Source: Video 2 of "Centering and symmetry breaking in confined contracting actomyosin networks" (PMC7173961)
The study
The authors enclose cytoplasmic Xenopus egg extract in cell-sized water-in-oil droplets, where bulk actin networks assemble and myosin acts on them. They use these artificial cells to ask how actin networks position internal components.

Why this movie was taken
It is part of the basic description of the system, and shows a droplet of the type the authors call polar, in which an aggregate of particulates from the extract lies near the droplet boundary. A companion movie shows a droplet with a centred aggregate. Left panel: bright-field. Right panel: spinning disk confocal image of GFP-Lifeact, which labels the actin network (white). The aggregate is visible in bright-field and appears as a dark exclusion zone in the fluorescence. Images are at the equatorial plane of a droplet squished in a 30 µm-high chamber to improve imaging. No added perturbation is mentioned. The printed clock runs from 00:00 to 01:37, most likely min:s, though the unit is not stated. Scale bar 20 µm.

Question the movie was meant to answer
How is the actin network distributed around an off-centre aggregate, does it move and in what pattern, and do the network and the aggregate position change over time?

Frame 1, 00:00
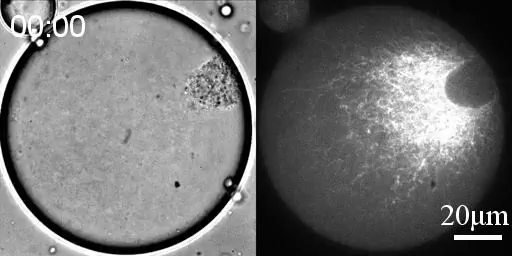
Cytoplasm from Xenopus eggs, sealed in an oil-bound droplet about 100 µm across, supplies actin, its nucleators and turnover factors, and myosin, without a nucleus or a normal cell cortex. In related extract systems, filaments assemble throughout the bulk while myosin contracts the network inward; disassembly near the contraction centre returns subunits to the cytoplasm, so a steady flow can persist. Inward flow also sweeps particulates into an aggregate, which the network surrounds and excludes. The experiment asks how such a network behaves, and where it holds its aggregate, when the contraction centre is off to one side.

The droplet is already polarised: the granular aggregate, roughly 20 µm wide, lies against the boundary, and GFP-Lifeact reports the densest F-actin hugging its inward-facing side. From there the network thins into a loose mesh of strands and clusters, leaving the far side with mostly diffuse signal, probably unbound probe plus sparse filaments. This gradient fits contraction toward the aggregate, with network accumulating as it converges, although locally enhanced assembly could contribute. Bright actin tapers along both flanks toward the boundary, while the aggregate itself excludes the network. Whether the network is flowing, and whether this asymmetry is stable, needs later frames.

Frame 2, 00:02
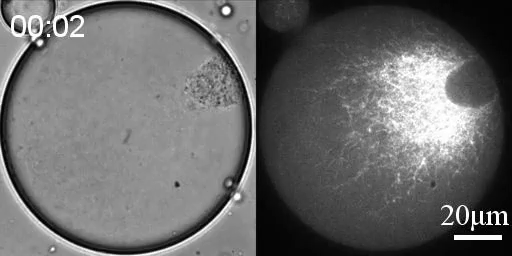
The network is already contracting toward the off-centre aggregate, and the polar state holds while it does. Within these 2.5 s, Lifeact-labelled strands and clusters around the aggregate's whole interior-facing side shift inward together, by about 0.5 µm in the mesh 40 µm from the aggregate's centre (0.2 µm/s) and about 1 µm at the sparse fringe (0.4 µm/s). The outer material therefore moves faster, as it would if contraction were spread through the mesh, although one short step cannot say whether the flow is steady.

The aggregate itself stays against the boundary with the same outline, and the densest F-actin still hugs its inward-facing side and tapers along its flanks, so this flow is neither pulling nor pushing it toward the centre. Forces on it are probably near balance, or it may be held at the interface; these frames cannot separate the two. Fine strands at the edge also change in detail, including some that are clearer now, which could reflect filament turnover or strands crossing the confocal plane.

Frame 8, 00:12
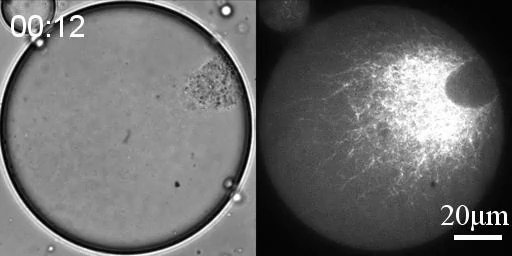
The network keeps contracting toward the off-centre aggregate, and individual structures now show it plainly. On the side facing the droplet interior, a Lifeact-labelled cluster gathers into a Y-shaped fork while moving about 3 µm inward in 10 s (0.3 µm/s), and a bright spot nearer the dense zone moves about 2.6 µm. Strands below also creep toward the aggregate, so the paths converge. Drift of the whole droplet cannot explain this, because the boundary and aggregate stay put.

Myosin pulling on a connected mesh is the likely driver, and faster movement farther out is what distributed contraction would give. Toward the upper flank, a faint strand condenses within about 5 s into a bright elongated cluster as it travels, probably through filament assembly or gathering by myosin, though it may also have come into focus. The dense cap does not visibly grow and faint outer strands persist, which suggests that disassembly near the aggregate and assembly farther out roughly offset transport. The motionless dark speck beyond the mesh is dirt in the light path, so it says nothing about what the flow can carry.

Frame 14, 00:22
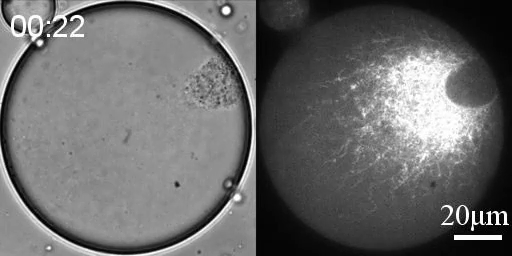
The network keeps contracting toward the off-centre aggregate, now at a steady pace. On the interior-facing side, a compact Lifeact-labelled cluster and the forked one below it each advance about 3 µm in 10 s (roughly 0.3 µm/s), while mesh closer to the aggregate covers only about 2 µm (0.2 µm/s). Across the mesh, inward speed rises from about 0.1 µm/s beside the aggregate to 0.4 µm/s at the fringe, strengthening the case for myosin contracting it throughout its bulk, at about 0.4 per minute overall, rather than pulling only at the aggregate surface.

The compact cluster has rounded up from an elongated one, as if its filaments were being gathered. Faint strands still reach well beyond these clusters, about as far as before, and move inward too. New assembly probably replenishes the fringe, although strands could also enter the confocal plane. The dense cap keeps its extent despite this influx, as expected if disassembly there balances arrival, but its near-saturated signal could hide modest accumulation. The aggregate does not shift measurably, so network flow continues without dislodging it from the boundary.

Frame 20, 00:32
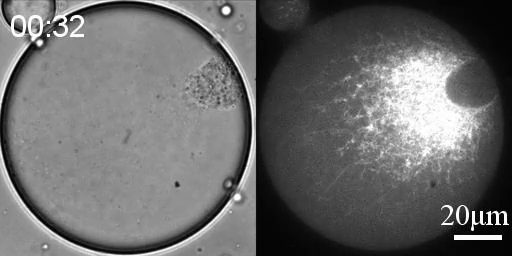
The network keeps contracting around the off-centre aggregate, and inward movement can now be followed on another flank. Across the droplet interior, the compact Lifeact-labelled cluster travels about 3 µm in 10 s and a cluster farther out roughly 4 µm, while along the lower fringe a bright cluster rises about 2.5 µm toward the dense zone. Motion from different sides thus converges, and the outer material still tends to move faster, as distributed myosin contraction would produce.

Just below the forked cluster, a diffuse patch condenses into one of the brightest foci in the mesh, its local contrast roughly doubling while it moves only about 1.5 µm. Local contraction gathering filaments into a knot is the likely cause, though added assembly or a focal shift could contribute. At the fringe, several faint strands have gone and a long, roughly radial one has appeared, probably through transport plus filament turnover, although focal-plane crossing remains possible. The dense cap and aggregate hold their places, so sustained flow still leaves the polar arrangement intact.

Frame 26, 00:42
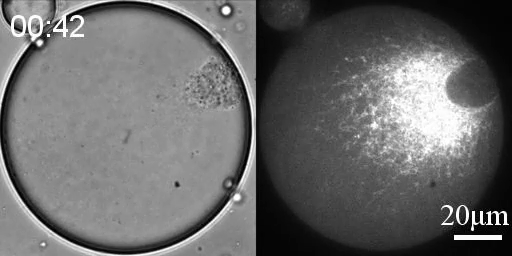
The network continues to contract toward the off-centre aggregate, and the upper flank joins the convergence: a small Lifeact-labelled cluster there advances about 2.5 µm in 10 s. Across the interior, the compact cluster also moves about 2.5 µm and the bright focus closer in just under 2 µm, while the lower cluster rises about 1.5 µm as it nears the dense zone. Speeds at a given distance barely differ from earlier intervals, so contraction appears steady rather than pulsed.

Filament structures also change as they travel. The original fork draws in its arms and becomes an elongated spot, moving only about 1.7 µm, while a second branched cluster farther out sheds its trailing arm and moves about 3 µm. The compact cluster dims, and the long radial strand at the lower fringe disappears. Disassembly during transport, or myosin gathering filaments into foci, could explain this, though strands may also leave the confocal plane. The dense cap shows no net growth, which still favours turnover offsetting influx, and the aggregate remains against the boundary.

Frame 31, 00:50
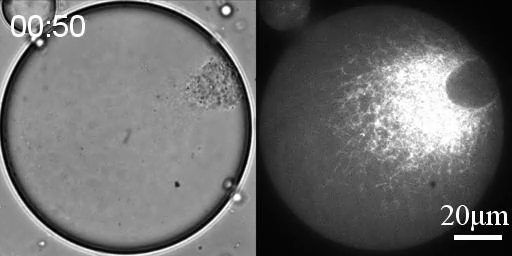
The network keeps contracting toward the off-centre aggregate at an essentially unchanged rate. On the interior-facing side, the former forked cluster moves about 2.7 µm in 8 s (roughly 0.33 µm/s), while a bright spot nearer the aggregate covers about 1.5 µm (0.2 µm/s). This preserves the faster-outside pattern expected if myosin contracts the mesh throughout its bulk.

The upper fringe shows turnover more directly. The Lifeact-labelled clusters there fade, while a faint curved strand appears just outside them, brightens and moves inward about 2 µm in roughly 5 s. Its gain in signal while being transported fits filament assembly or bundling within the mesh, although drift into the confocal plane could contribute. A branched set of strands also becomes visible at the lower fringe, so new filaments probably keep the edge supplied as older material is drawn in.

The dense cap does not visibly expand and the aggregate stays at the boundary, so the polar state persists with flow.

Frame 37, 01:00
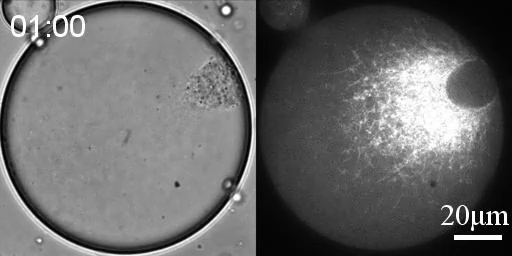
The network keeps contracting toward the off-centre aggregate at nearly the same pace: on the interior-facing side, a compact Lifeact-labelled spot moves about 2.5 µm in 10 s, and a cluster nearer the upper flank covers about 2 µm. At the lower fringe, the branched strands that had just appeared are drawn inward, their inner node at about 0.27 µm/s and their fainter outer parts at about 0.3–0.35 µm/s. Across the whole mesh, speed still climbs from about 0.15 µm/s some 30 µm from the aggregate's centre to 0.4 µm/s at the fringe, so neighbouring parts draw closer together, as distributed myosin contraction predicts.

That branched set becomes a longer, straighter strand pointing toward the dense zone. Tension along a connected bundle could align it, though filament assembly or bundling may also contribute. Beyond the upper fringe, short oblique bundles form, and a long faint strand trailing outward strengthens again over the last few seconds, probably replenishing the edge, unless it moved within the confocal plane.

The dense cap and aggregate hold their places, so continued influx still leaves the polar state intact.

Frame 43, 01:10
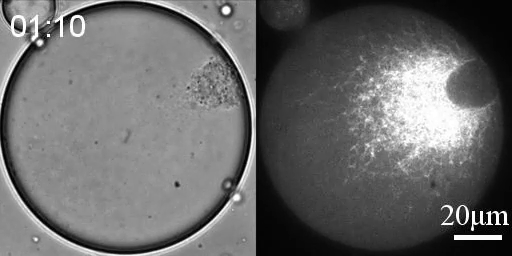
The network keeps contracting toward the off-centre aggregate while a fringe strand is partly lost and partly drawn in. Beyond the upper flank, the outer tail of the long strand fades within about 5 s, but its inner end survives as a bright cluster and is carried about 3 µm inward in 10 s. The fringe therefore does deliver material to the mesh, while filaments in the thin tail are short-lived; disassembly or severing could explain the fading, as could exit from the confocal plane. Fainter strands become visible farther into the droplet interior, so the edge is probably resupplied by new assembly.

At the lower fringe, the straight strand loses its outer tail; its bright node survives with short branches and is drawn in about 2.5 µm in 10 s. A nearby Lifeact-labelled cluster brightens roughly threefold in contrast and moves inward at about 0.25 µm/s, while spots closer in on the interior-facing side move at about 0.2 µm/s. Contraction therefore has not slowed. The dense cap and aggregate keep their places, consistent with turnover balancing influx.

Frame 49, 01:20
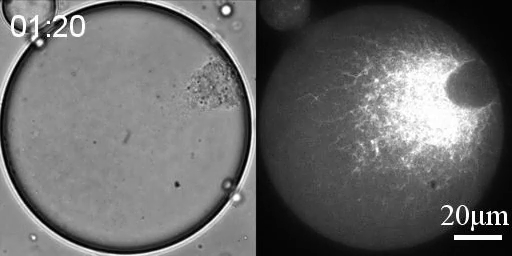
The network keeps contracting toward the off-centre aggregate while its sparse edge is visibly rebuilt. Beyond the upper flank, a Lifeact-labelled strand brightens over about 5 s into a forked bundle that joins clusters already in the mesh, and is carried inward at roughly 0.35–0.4 µm/s. Far out in the interior, about 55 µm from the aggregate's edge, a branched bundle sharpens from a faint trace and moves at about 0.5 µm/s; thin strands link it back toward the mesh. Assembly or bundling at the fringe probably feeds the flow, though strands could also enter the focal plane. At this resolution the forks are bundle junctions, so they do not show Arp2/3 branching.

Closer in, a bright spot moves about 2.3 µm in 10 s (0.23 µm/s), slower than the new strands, as distributed myosin contraction predicts. At the lower fringe, the node with short branches is drawn in 2–3 µm; a neighbouring cluster condenses into a brighter rod, probably by local compaction. The cap and aggregate hold their places, so polarity persists despite continual influx.

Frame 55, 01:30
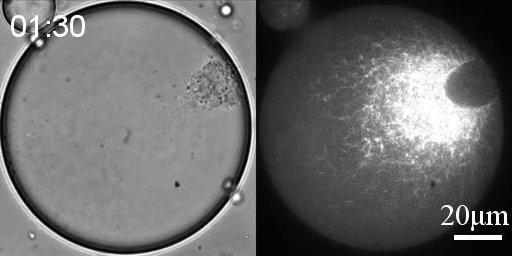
The network keeps contracting toward the off-centre aggregate while the newly built edge structures become shorter and more compact. The branched bundle far out in the interior loses most of its arms and is left as a faint spot, moving inward about 4 µm in 10 s. The forked bundle near the upper flank also sheds its outer branches, ending as a short row of spots. Disassembly or gathering by myosin could produce both changes, as could strands leaving the confocal plane.

At the lower fringe, an outer node advances roughly 3.5 µm while the bright rod nearer the aggregate moves about 2.5 µm, so the mesh between them shortens. A spot closer still, on the interior-facing side, covers about 1.7 µm, keeping the faster-outside pattern of distributed contraction.

Faint curved strands become clearer beyond the lower flank, probably through renewed assembly. The dense Lifeact-labelled cap and aggregate stay in place, so polarity remains a steady flowing state.

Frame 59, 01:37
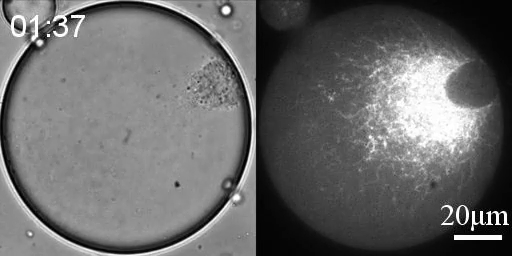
The network keeps contracting toward the off-centre aggregate to the end of the movie, with no sign of slowing. At the lower fringe, a bright Lifeact-labelled cluster moves inward about 2.3 µm in 7 s (0.33 µm/s) while the rod nearer the aggregate covers about 1.5 µm (0.2 µm/s), so the mesh between them shortens again. Far out in the interior, the faint spot moves roughly 3 µm and brightens into a small cluster of spots. The earlier dimming was therefore not simply its disassembly; new assembly, myosin gathering filaments or a focal shift could explain the recovery. Nearby, a wavy strand becomes clearer and reaches toward the dense mesh, probably renewed assembly at the edge.

Over 97 s, outer material travels many micrometres while the dense cap and aggregate stay put. The polar state is thus a sustained flow, most simply explained by myosin contraction balanced by turnover. What holds the aggregate at the boundary, force balance or attachment, remains unresolved without a perturbation.

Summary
Egg extract supplies actin and myosin inside an oil-bound droplet. Myosin probably contracts the bulk F-actin mesh toward one site while turnover replaces it, although in similar droplets inhibiting myosin slowed flow only slightly in one study (PMC8465277). At 00:00 the system is already polar: the aggregate lies against the boundary, and Lifeact-labelled actin is densest on its inward-facing side, thinning away from it. Coherent inward motion is present from the first interval (00:00–00:02) and continues to 01:37. Material converges from several flanks, at roughly 0.1 µm/s beside the aggregate, 0.2 µm/s some 40 µm from its centre and 0.3–0.5 µm/s farther out, as contraction distributed through the mesh would produce. Meanwhile strands appear, brighten, condense or fade at the fringe, so filaments there probably form and turn over within seconds, although some may cross the focal plane. Some feed the mesh directly: near 01:10 a strand's outer tail fades while its inner end is carried in. The dense cap does not visibly grow, which suggests disassembly balances influx, but its near-saturated signal limits this inference. The aggregate stays at the boundary throughout.

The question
The movie answers this largely, but not completely. The network is strongly asymmetric: actin is concentrated around the aggregate's interior-facing side, tapers along its flanks and is sparse across the droplet, as every frame shows (for example 00:00 and 01:37). It flows inward, faster farther out, in every interval. The flow is steady: speed about 50 µm from the aggregate's centre stays near 0.3 µm/s throughout, without the periodic contraction waves reported in another extract-droplet study (PMC7295813). Flow pattern, cap and aggregate position persist over 97 s, while individual fringe structures turn over. One plane, a bright cap and a short recording leave motion in depth and longer-term stability open. The movie does not show how polarity arose or what holds the aggregate.

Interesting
First, the sparse edge renews unevenly: strands 52–60 µm from the aggregate's centre are clearest around 00:30–00:40, weaker near 00:55 and partly recovered later, and a distant cluster brightens by 01:37. Local assembly bursts could feed the flow. Confidence is moderate; volumetric imaging with single-molecule actin labelling would separate assembly from focal crossing, and Arp2/3 or formin inhibitors would identify the nucleators.

Second, thin actin bands run along the aggregate's flanks to the boundary in every frame examined closely. They could transmit force or help anchor the aggregate, or merely be network squeezed past it. Their presence is fairly certain, their role a guess. In a related system, cutting the network between an aggregate and the boundary let the aggregate move back toward the centre (PMC7295813); the same laser cut here would test it.

Third, speed rises more steeply at the fringe than in the dense cap: the mesh seems to contract at about 0.3 per minute near the aggregate and 0.6–0.7 per minute in the sparse zone, whereas earlier work on such droplets describes one uniform rate (PMC8465277). Dense actin beside the boundary might resist contraction, or out-of-focus light in the cap could hide part of its motion. Confidence is moderate to low. Following photoactivated actin marks in the cap, in polar and centred droplets, would tell.

